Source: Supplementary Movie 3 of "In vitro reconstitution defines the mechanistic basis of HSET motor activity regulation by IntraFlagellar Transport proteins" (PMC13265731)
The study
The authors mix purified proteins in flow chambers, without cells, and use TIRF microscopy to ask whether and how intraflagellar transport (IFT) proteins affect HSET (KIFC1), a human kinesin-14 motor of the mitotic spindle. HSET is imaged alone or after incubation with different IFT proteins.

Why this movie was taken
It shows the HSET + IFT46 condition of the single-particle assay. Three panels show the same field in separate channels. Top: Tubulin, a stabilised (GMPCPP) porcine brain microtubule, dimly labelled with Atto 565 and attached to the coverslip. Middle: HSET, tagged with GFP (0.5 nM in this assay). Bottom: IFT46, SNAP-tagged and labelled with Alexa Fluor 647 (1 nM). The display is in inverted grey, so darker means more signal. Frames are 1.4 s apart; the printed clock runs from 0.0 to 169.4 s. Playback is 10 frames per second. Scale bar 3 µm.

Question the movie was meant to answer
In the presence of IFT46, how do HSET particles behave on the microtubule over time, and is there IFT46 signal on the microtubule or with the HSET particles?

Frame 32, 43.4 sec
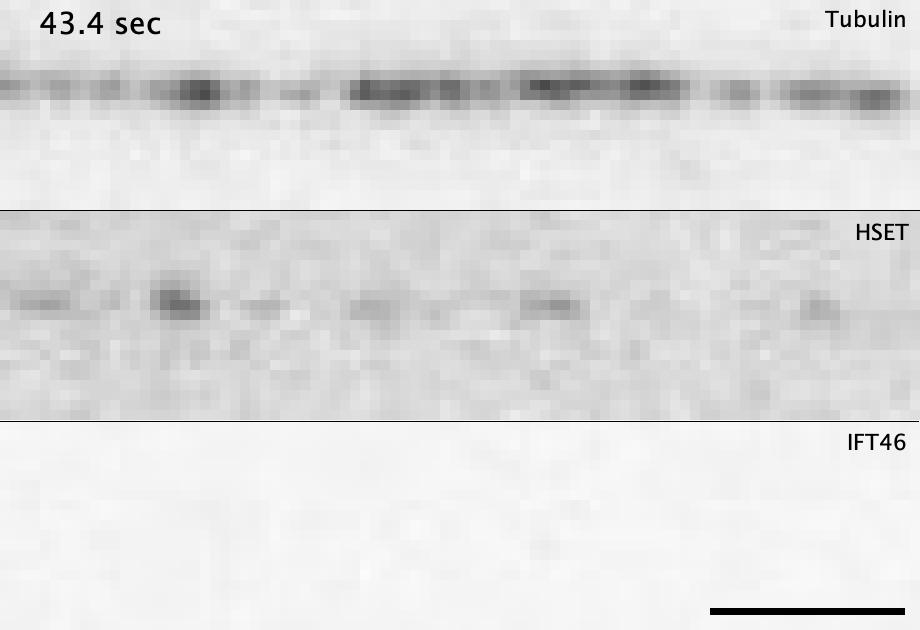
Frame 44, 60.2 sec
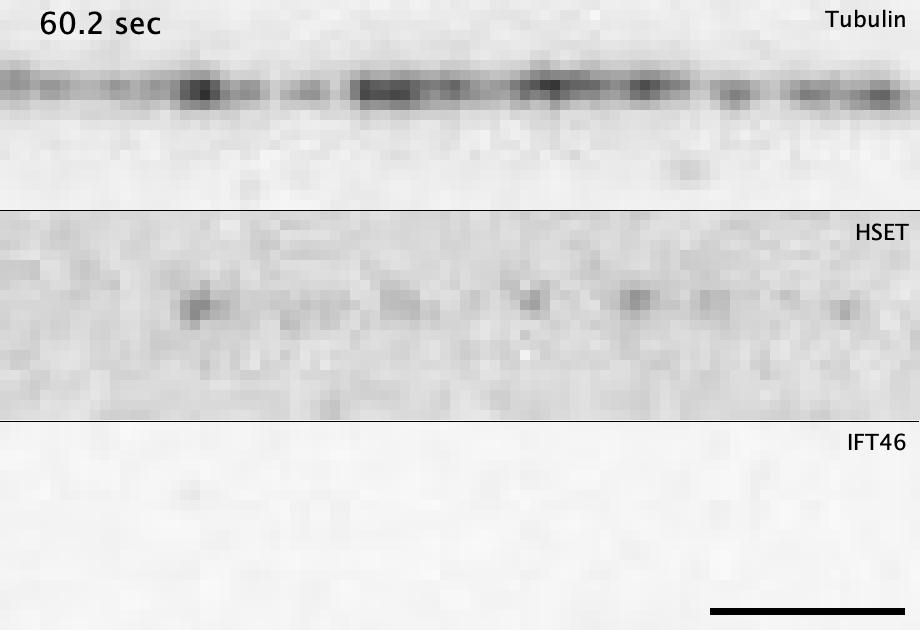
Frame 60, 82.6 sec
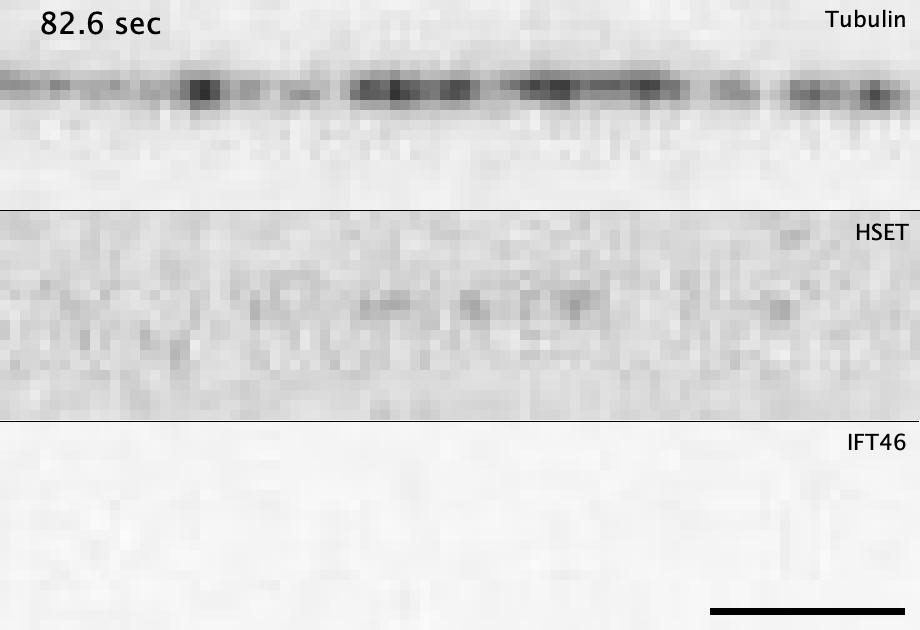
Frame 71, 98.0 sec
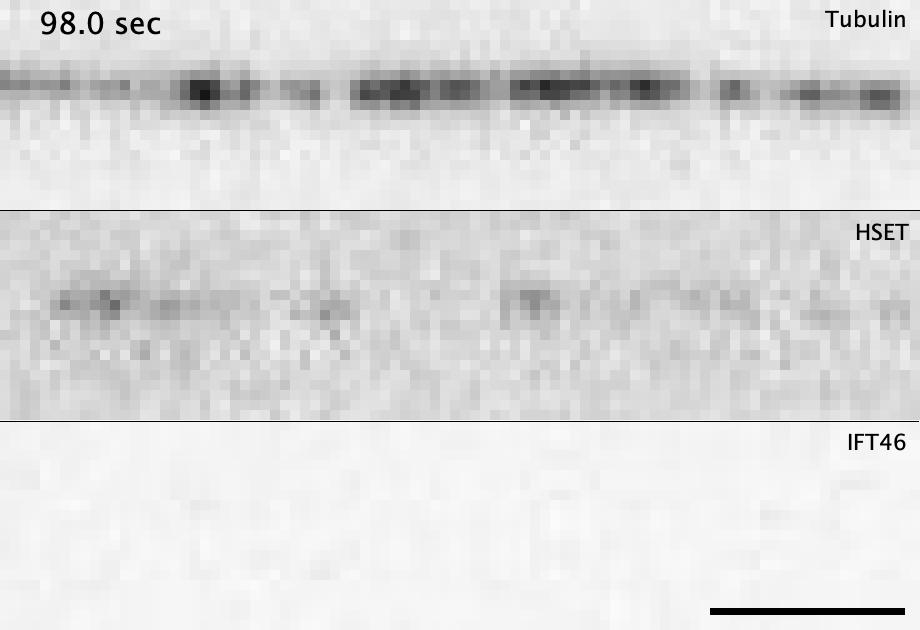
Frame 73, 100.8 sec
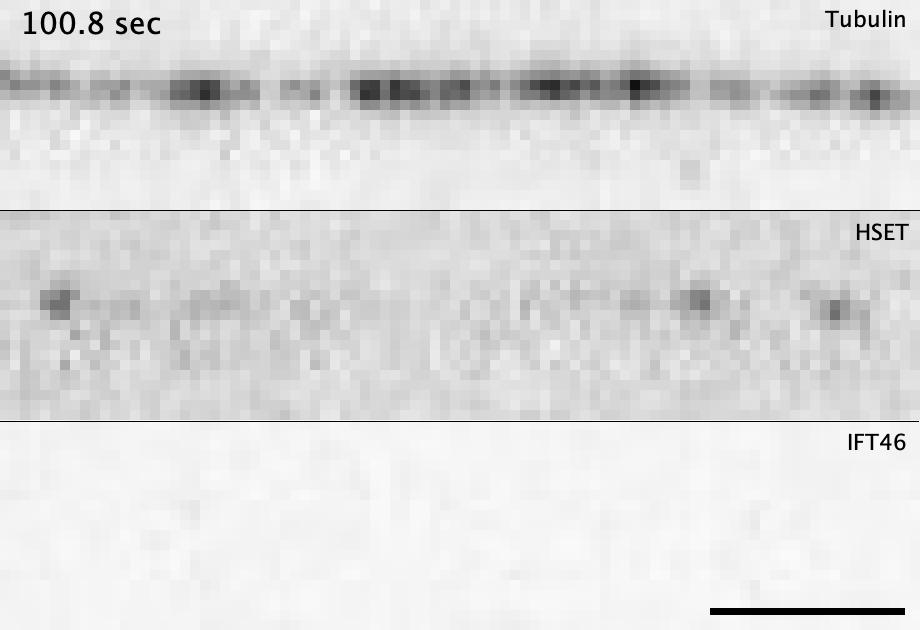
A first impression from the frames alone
A lone IFT46 particle travels about 1.7 µm along the lattice without a bright HSET carrier. Seen: one IFT46 spot appears at 67.2 s, moves left almost monotonically on the microtubule line and is last present at 77.0 s. It is the only clear discrete IFT46 particle in the movie, and it lands on the microtubule, not on the much larger glass area around it. In the HSET channel there is no strong spot beneath it. At 71.4 s it lies between two faint HSET signals, and at 77.0 s the nearest compact HSET is several tenths of a micrometre away. Known: the study reports that IFT46 alone does not bind microtubules, and single HSET dimers diffuse. Inference: a rare, dim or dark HSET (bleached or non-fluorescent GFP) may carry IFT46, by diffusion or by short directed stepping. A weak direct IFT46-lattice contact, or contact that needs HSET only to start, is also possible. If carriage is real, IFT46 does bind HSET but too rarely or briefly to show in population averages.

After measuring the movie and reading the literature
A single IFT46 spot probably rides faint HSET
One labelled IFT46 particle (the only one in the movie) moves about 1.7 µm along the microtubule in ten seconds, probably with a faint HSET motor that is easy to miss because the colour channels are slightly offset in space and time; the same streak is already printed in the paper's own kymograph.

What cannot be settled first: this is one IFT46 particle in one movie. No other IFT46 movie exists, the polarity of the microtubule is unknown, and landing rates with and without HSET are not available.

HSET (KIFC1) slides and bundles spindle microtubules. The paper uses IFT46 as a negative control: it binds HSET less than IFT52/70 does and does not significantly raise the rate of processive runs. In this movie the IFT46 channel is nearly empty apart from one particle.

That particle is real. It stands 32-47 robust SD above background in frames 49-56, keeps steady brightness and is gone one frame later. It moves 1.65 µm left in 9.8 s, six of seven steps in that direction, about 168 nm/s. After allowing for the channel offset, measured from a static tubulin bleed-through spot, it lies on the microtubule.

The first reader saw no bright HSET beneath it, which is right, but faint HSET is probably there. In Movie 1, where IFT52/70 visibly travels with HSET, the two spots are also displaced, and the displacement changes between neighbouring frames because the particle moves between exposures. Around the IFT46 track, faint compact HSET spots follow the same diagonal. At corrected positions HSET is above the line mean in 7 of 7 frames, with p between 0.018 and 0.06 over eight settings. With a lag of 0.5-0.7 step, shuffling positions among frames gives p=0.012-0.016 and the mirrored track scores near zero. A similar test detects HSET in 18 of 20 windows of Movie 1. Against this, the effect is not significant without the lag (p=0.21 uncorrected, 0.089 registered, 0.13 shuffled), and HSET is dense on this microtubule.

Carriage by HSET is the simplest account. GFP-HSET pulls down IFT46 about 15-fold over GFP, and the speed resembles that of IFT52/70-HSET tracks and of HSET carrying tubulin, 148 nm/s. The blank IFT46-alone kymograph agrees, but a single blank kymograph cannot exclude rare direct landings. Directed motion is untested: the bias has p about 0.03-0.04, yet a random walk could sometimes give it.

The event is not hidden. Fig. 1d prints it as an oblique streak, though the text passages and the review responses read do not discuss it. How many of the 223 HSET-IFT46 events carry IFT46 signal is not stated. Counting them, with channel offsets corrected and beside a matched IFT46-alone chamber, would answer it. As a finding it is a rare, expected event already on display, and it merits a low score.

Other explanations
1) Direct IFT46-lattice contact without HSET, about 16%: for, no bright HSET, marginal lag-dependent statistics, and one blank control kymograph cannot exclude rare landings; against, corrected HSET signal.
2) IFT46 on a dark HSET, with the faint GFP signal a coincidence, about 6%: not excluded, not needed.
3) Free dye, debris or aggregate, about 3%: against, eight frames confined to the line, steady brightness, no comparable spot on the glass in 122 frames.
4) Bleed-through or drift, under 1%: bleed-through is static and weak (6.7 grey levels); the tubulin pattern does not move.

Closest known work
PMC13265731 (opened; nearest): same event plotted in Fig. 1d; HSET-IFT46 pull-down; co-moving HSET-IFT52/70. Left as new: only the statement that faint HSET accompanies this one IFT46.
PMC7271317 (opened, IFT46 passages): GFP-HSET pulls down recombinant IFT88/70/52/46; no IFT46 alone, no single-particle transport in those passages.
PMC6037785 (opened, passages): single HSET diffuses; HSET carries Cy5-tubulin at 8.9 µm/min; different cargo.
Searches for IFT46 single-molecule motility on microtubules returned nothing closer.

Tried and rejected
Uncorrected same-frame co-localisation: p=0.21; it ignores the ~7-8 px offset and channel lag seen in Movie 1. Registration without lag: p=0.089, shuffle p=0.13. Best lag chosen afterwards: p=0.014, or 0.058 allowing for the choice. Nearest-peak distances: 24-133 nm in 5 of 8 frames (including frame 56), 0.3-1.4 µm in 3; not decisive. A regression for the exact lag in Movie 1 was inconsistent (c=-3.5, slope -0.90), so several lags are reported; median residuals there were smallest at 0.25-0.75 of a step, depending on the assumed offset. HSET kymograph correlation: slight leftward bias only, also in Movie 2. HSET brightness: display scaling differs between movies, so motor number could not be estimated. The Movie 1 sensitivity test allowed for a slanted microtubule only approximately.

